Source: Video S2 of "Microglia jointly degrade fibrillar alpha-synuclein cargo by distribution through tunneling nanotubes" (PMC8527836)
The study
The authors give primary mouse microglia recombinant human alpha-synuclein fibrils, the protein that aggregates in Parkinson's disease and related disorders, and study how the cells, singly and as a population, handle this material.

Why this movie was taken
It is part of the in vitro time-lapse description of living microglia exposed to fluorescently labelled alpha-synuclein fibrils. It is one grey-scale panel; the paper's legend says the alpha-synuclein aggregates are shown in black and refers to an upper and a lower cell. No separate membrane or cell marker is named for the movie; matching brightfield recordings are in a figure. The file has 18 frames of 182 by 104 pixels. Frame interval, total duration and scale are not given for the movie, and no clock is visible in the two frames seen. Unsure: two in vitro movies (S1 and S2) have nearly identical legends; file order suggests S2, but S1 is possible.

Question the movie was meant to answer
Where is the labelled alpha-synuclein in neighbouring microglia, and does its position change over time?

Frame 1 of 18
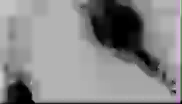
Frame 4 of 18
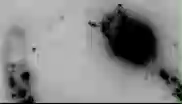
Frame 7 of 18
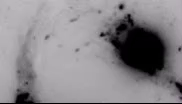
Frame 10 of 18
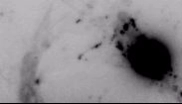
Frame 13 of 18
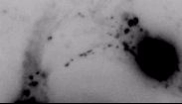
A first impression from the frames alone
The bridge may begin as a pinned tip left behind by the crawling cell. Seen: the short labelled tip travels with the lobe through about frame 6, nearly stops in frames 6-7 while the soma keeps moving away, then lies just off the lobe in frame 8 and forms the near end of the streak in frame 9. Its steps are small and continuous, so the tip and the later bridge punctum are probably the same object, which strengthens the notes' link based on a single jump. Inference: adhesion pins the tip and the retreating cell draws out a tether, which later carries cargo. This would be a retraction fibre converted into a transfer route, rather than a tube grown toward a neighbour.

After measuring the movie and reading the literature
Protein clump leaves one microglia along a thread
In this one recorded event, a bright clump at the edge of a microglial cell probably becomes the first bead of the bridge to its neighbour, but it does not stay put as a stuck point should, and thin processes already reach into the gap, so the idea that a crawling cell left it behind is not supported.

The reader saw a labelled tip on the upper microglia travel with the cell, slow, and reappear as the near end of a bridge to its neighbour. It was read as an adhesion left behind, from which the retreating cell draws a tether. All of this rests on one event in one movie. The decisive tests, a membrane label, a fixed reference and a shorter frame interval, cannot be run on these files.

The first half mostly stands. The tip moves with the cell body between frames 5 and 6 (0.4 pixel apart after subtracting body motion), slows in frames 6-7, is off the lobe in frame 8 and heads the streak in frame 9. Its contrast is similar throughout and no equal competitor is nearby, so tip and bead are probably one object. The paper shows this: in Fig. S1H the authors' arrow begins on the tip and follows it into the gap. The first panels match frames 6, 8 and 10 by eye, which points to Video S2 at about 20 seconds per frame; the last two panels are about one frame off that clock.

The second half is not supported. A pinned point should stay still. As it detaches, in frames 7-9, the bead takes steps of 5.0 and 5.9 pixels, more than the body's. Over frames 7-11 it advances 9.7 pixels along the later bridge toward the other cell while the body recedes 5.6. In fairness to pinning, the bead is slower than the body in 3 of 5 intervals after frame 6. Crawling itself is uncertain, because the other cell's process shifts the same way early on.

A route may already exist. In frame 7 two more beads lie in line with the tip across the gap, joined by a shallow ridge, but the same test is negative in frames 5 and 6. Brightfield at 0:00 and 0:40 shows fine processes of the lower cell reaching into the gap, close to the reader's own refutation test, although which thread carries the bead cannot be seen.

My preferred reading, about 60%, is that the clump moves onto an existing thin process. Against it, the bead moves about 11 pixels sideways, bead spacing is erratic, and its arrival was not tracked past frame 11. A donor protrusion with cargo at its tip remains possible.

None of three other movies showed a comparable tip, though two were poor tests. Bridges left by separating cells are an established idea, and macrophage bridges have been filmed growing from protrusions. Nothing new remains in the observation, which the authors already display.

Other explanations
1. Pinned tip drawn into a tether (reader's reading), about 10%. For: tip slower than soma in 3 of 5 intervals after f6; tip-soma distance grows from 43.5 to about 56 px (a check offsets). Against: it moves faster than the soma in the two intervals of detachment (f7-f9); no other tracked feature shares its net motion, as a pinned object's shift would require; beads and processes are already in the gap.
2. Protrusion of the upper cell extending with cargo at its tip, about 20%. For: it is a short spike on the lobe in f4-f6 and moves outward in the soma frame. Against: in f7 other beads already lie ahead of it. Not excluded without a membrane label.
3. Mixed or apparent: shared field shift, sideways thread motion and bead swapping between frames, about 10%. For: both cells shift together early, and bead spacing is erratic. Against: stable contrast and compact track of the near bead.

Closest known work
Nearest, PMC8527836 (source, opened): the same event, with arrows treating it as cargo on a thin connection; it does not propose a pinned-tip origin. Nothing in the observation is left as new; only the rejected mechanism is absent from it.
PMC13237313 (opened): review of two nanotube origins, filopodia-like extension and cells moving apart after contact. The second is the general form of the reader's idea but starts from two touching cells, not a substrate-pinned tip.
PMC5561213 (opened): macrophage nanotubes filmed forming from filopodia-like protrusions of one or both cells; also names dislodgement. Different cells.
PMC10195781 (opened): microglial nanotubes and alpha-synuclein; passages read did not describe a retraction origin.
PMC12002979 (opened): live protocol, notes nanotubes and filopodia are hard to tell apart.
PMC11473597 and PMC10397319, search abstracts only: migrasomes and integrins on retraction fibres; related idea, not tested here.

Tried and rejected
Looked for fixed specks to anchor the pinning claim: none usable; gap specks move 2-8 px per frame and regional matching is poor there. Tried to separate crawling from stage drift using the left process and S1H panels: both sides of the field shift together early and the panels are too small for a firm answer. Line-profile test for a thread before detachment: absent in f5 and f6, weak in f7, clear in the f12 positive control. No repeated frames by frame difference. Dropped from my first draft: the claim that the tip slows for only one interval (it is slower than the soma in 3 of 5).

